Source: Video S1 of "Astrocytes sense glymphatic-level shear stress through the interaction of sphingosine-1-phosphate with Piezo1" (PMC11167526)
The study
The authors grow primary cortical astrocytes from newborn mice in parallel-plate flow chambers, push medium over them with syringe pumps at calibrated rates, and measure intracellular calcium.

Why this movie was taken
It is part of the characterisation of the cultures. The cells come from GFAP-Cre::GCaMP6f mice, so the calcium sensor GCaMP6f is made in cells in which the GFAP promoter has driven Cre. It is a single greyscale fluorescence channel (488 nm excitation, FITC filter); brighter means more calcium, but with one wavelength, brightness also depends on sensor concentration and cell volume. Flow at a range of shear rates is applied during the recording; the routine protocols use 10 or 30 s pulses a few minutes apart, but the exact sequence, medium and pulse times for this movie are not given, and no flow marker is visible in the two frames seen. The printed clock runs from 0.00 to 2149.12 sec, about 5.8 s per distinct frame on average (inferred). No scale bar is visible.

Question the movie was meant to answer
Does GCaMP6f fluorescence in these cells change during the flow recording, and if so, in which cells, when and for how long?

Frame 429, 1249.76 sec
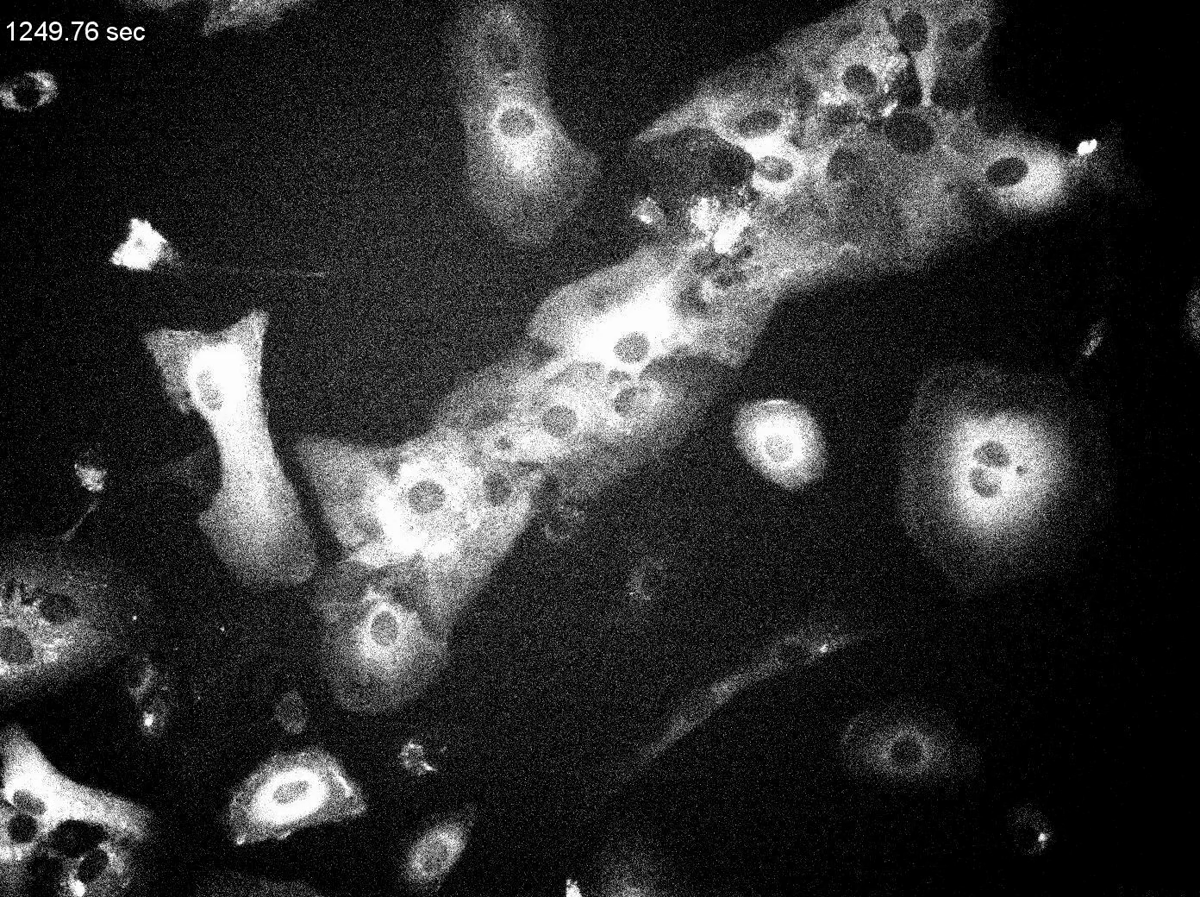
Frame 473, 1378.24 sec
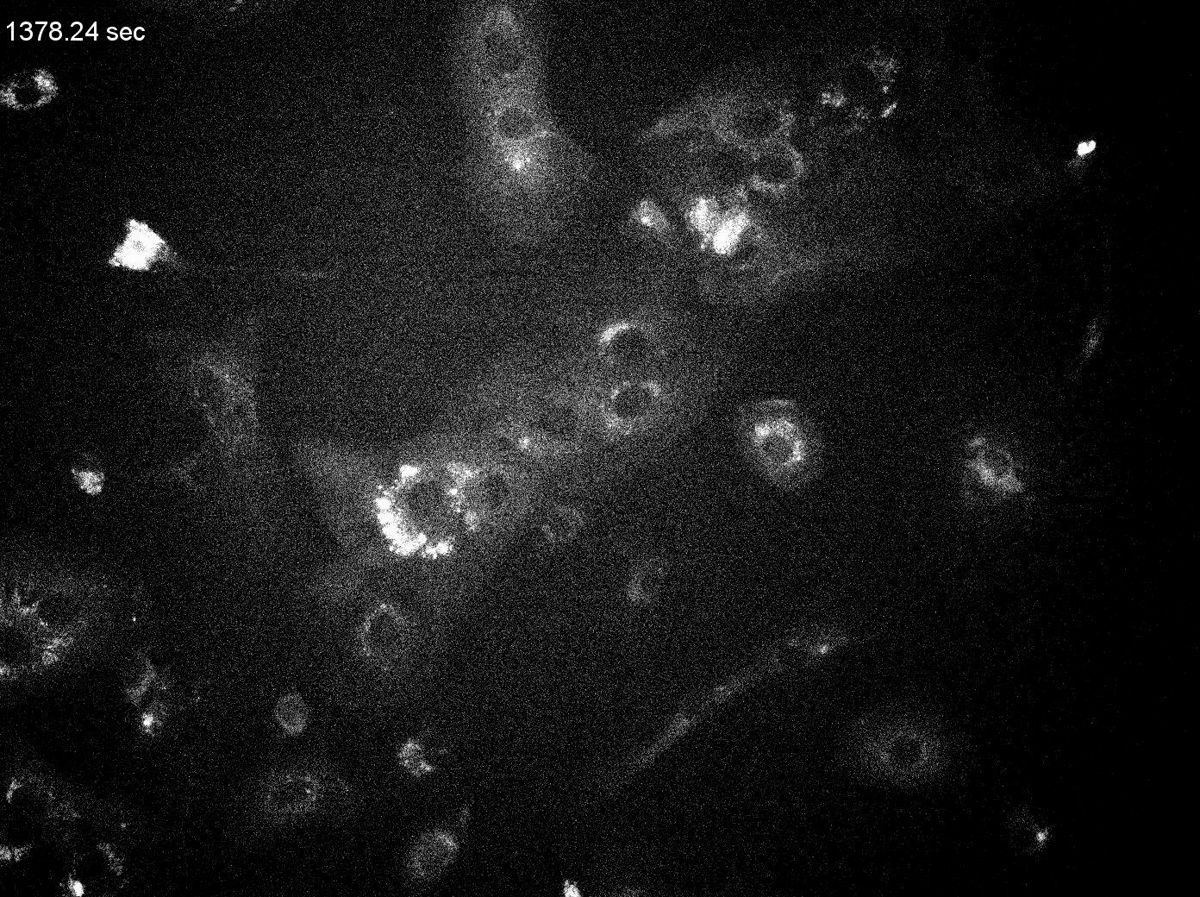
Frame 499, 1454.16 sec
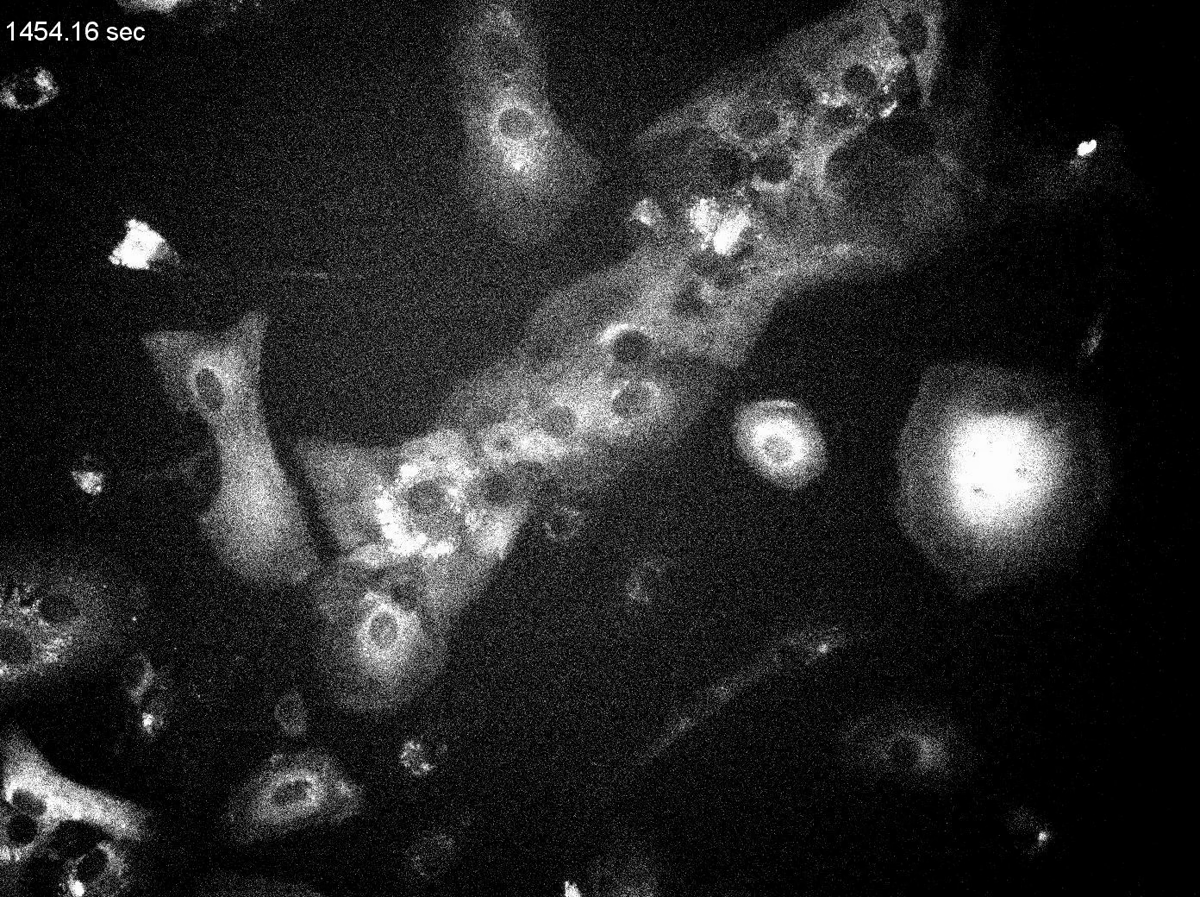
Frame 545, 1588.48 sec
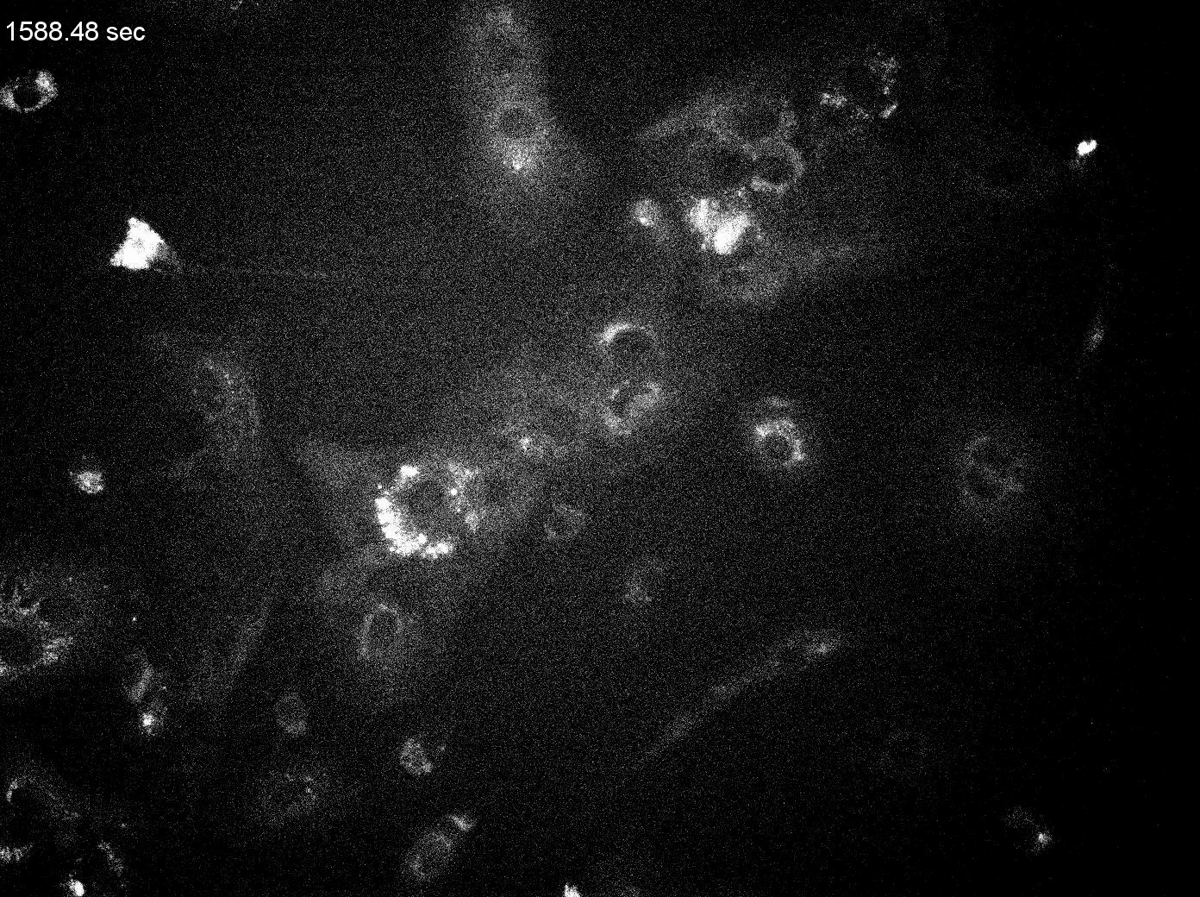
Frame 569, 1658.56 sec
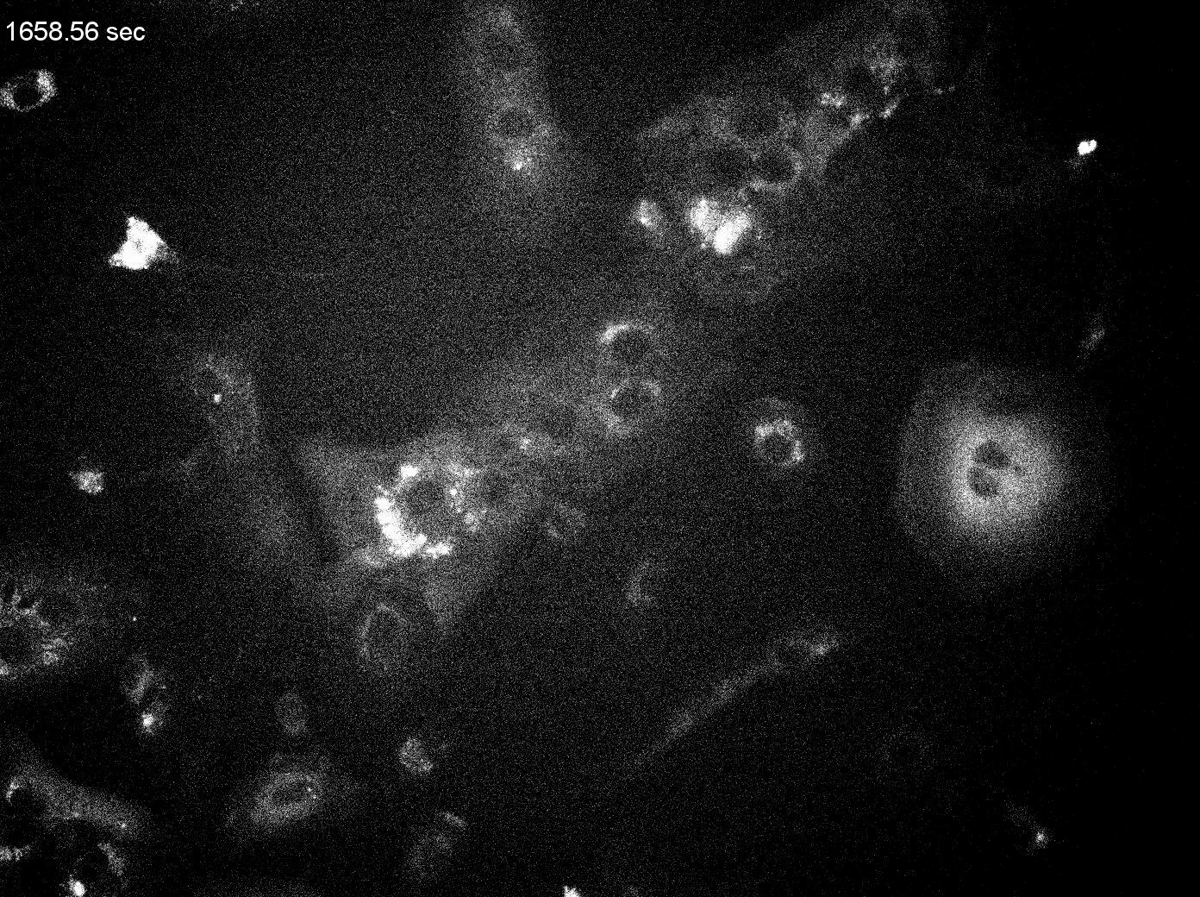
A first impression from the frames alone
A new cap on the isolated cell brightens with later rises and outlasts the cell body. Seen: close-ups to about 1174 s show a smooth upper margin. From about 1250-1285 s a thin arc sits just outside the granule ring and is clear from 1378 to 1588 s. By 1875 s it is a compact, near-saturated patch. It is still intense at 1904-1962 s while the cell body is fading, dim by 2021 s and hardly visible at the end. The notes do not mention it. Inference: a bleb, folded lamella or small attached body that formed during the flow series and holds calcium or sensor longer than the soma, as a compartment with a narrow neck or few ER pumps might. A bleb would suggest local membrane-cortex damage from repeated shear. An attached cell or fragment carried in by flow is the alternative, and slow focus drift could reveal a pre-existing edge.

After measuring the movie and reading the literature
A ruffle-like edge patch keeps its own calcium
In one cultured astrocyte out of the two seen to grow a fold at the edge during repeated fluid pulses, the fold stayed bright about three times longer than the rest of the cell after one of eight pulses, which suggests a local calcium signal.

What could not be tested comes first. There is no other movie, no membrane or volume marker, no z-stack and no recording without flow. What follows rests on one cell; cause and mechanism are open.

The observation is real. A smooth upper edge gains a faint arc by 1140-1235 s, a ridge by 1340-1445 s, a dome by 1750-1830 s and then a compact patch. The opposite edge shows no such ridge, drift is under 2 px and the granules stay sharp. The structure slides about 10 px along the margin. A second isolated cell also makes curved, cup-like and linear folds. A ruffle or folded lamella fits better than a bleb, though shape alone cannot decide. A fold is thick, and thickness with a one-wavelength sensor explains the bright resting ridge and most of pulses 5 to 7.

The last pulse is different. It is the return to 5.8 dyn/cm2 after a step-down to 0.2 (Figure S1F). Dividing the cell edge into twelve sectors, the sector with the fold takes 157 s to fall to a quarter, the other eleven take 40-64 s, and none of 84 sector-pulses before exceeds 75 s. The fold's area is steady while it fades. The peak is clipped, so the true duration is shorter, and the late fitted taus overlap with those elsewhere. A lead is also present but small. At 1845 s the light summed over the whole fold zone rises 2.4-fold while the opposite side is nearly unchanged; at 1840 s it has not risen, so the apparent earlier rise may be the dome compacting. Three of 84 earlier sector-pulses also cross threshold early, so the lead is weak by itself.

Two results limit the claim. The fold has no long tail in pulses 5 to 7 and follows the soma in a small event at 2096-2108 s, which speaks against the first reader's slow-clearing compartment. And the second folded cell shows neither lead nor tail at the last pulse. So the local signal is 1 of 2 folded cells and 1 of 4 pulses with the fold present. Temporary local calcium entry is the best reading, by inference.

The paper plots five ROIs, none here, and does not mention edge folds. The nearest known work is Piezo1-driven ruffling in cancer cells; channels at ruffles, polarised calcium in endothelium under flow and calcium-rich blebs are also known. What is left as new is one example in an astrocyte under shear. A volume dye, unclipped faster imaging and a no-flow control would decide.

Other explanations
1. Thickness or sensor concentration only, about 25% for pulse 8, probably most of pulses 5-7. For: one wavelength, clipped peak, overlapping late taus. Against: the tail and the integral step.

2. Standing compartment that clears calcium slowly, about 10%. Against: fast, shared decay in pulses 5-7 and at 2096-2108 s.

3. Bleb from cortex damage, about 10%. For: dome at 1750-1830 s; local calcium is known in blebs. Against: begins as a line, lasts about 15 min, slides along the edge; the cell recovers from each pulse. No damage dye, so not excluded.

4. Fragment or small cell carried in by flow, about 7%. For: independent calcium; dome projects beyond the edge. Against: grows in place from an arc and moves continuously.

5. Drift, focus or bleaching, under 3%.

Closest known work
Nearest: PMC9136143 (opened, passages): Piezo1 calcium influx by Yoda1 increases membrane ruffling in cancer cells. Same: Piezo1 calcium and ruffles. Left as new: a single fold in an astrocyte under shear whose own calcium signal outlasts the cell's.

PMC11167526 (source, opened): same movie, whole-cell responses only.

PMC5428229 (opened, passages): STIM1/ORAI1 at ruffles in U2OS cells; possible local entry route. No shear, no astrocytes.

PMC11213468 (opened, passages): flow-aligned endothelial cells show TRPV4 calcium activity at the downstream end. Same: flow and subcellular GCaMP signals. Differs: 48 h flow, oscillations, no edge fold.

PMC7817837 (opened, passages): GCaMP6s calcium higher in expanding blebs via STIM-Orai. Differs: no flow.

PMC6685976 (opened, passages): local Piezo1 flickers from traction forces.

PMC7686466 (opened, passages): astrocytes ruffle near lysed debris, sooner under flow; calcium under flow left for later work.

PMC11507850 (opened, passages): review of linear and circular ruffles.

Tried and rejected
- A 6-12 s lead: narrowed to about 6 s, since at 1840 s the dome-zone integral had not risen.
- Lead as a firm claim: weakened, since 3 of 84 earlier sector-pulses also cross early.
- Repeat in the second folded cell: came out against. At pulse 8 its fold-side sectors (30-60 degrees) cross two frames later than most and decay in 40-46 s. One 140 s value at pulse 6 (30 degrees) is not used, because values of 110-146 s also occur in sectors with little or no signal.
- Uniform cells as negative controls: the polygonal cell and the lower-left cell cross within one frame in all sectors at every pulse and show no single-sector tail at pulse 8. The dim cell at (905, 735) flickers and was not usable.
- Standing slow clearance: rejected.
- 128 s cap half-decay as a clean number: rejected, clipped.
- Whole-field search for late bright spots: mostly debris, no usable count of folds.
- Bright band under the upper right cluster: already there at 500-600 s.
- A check failed for memory; redone in a check.

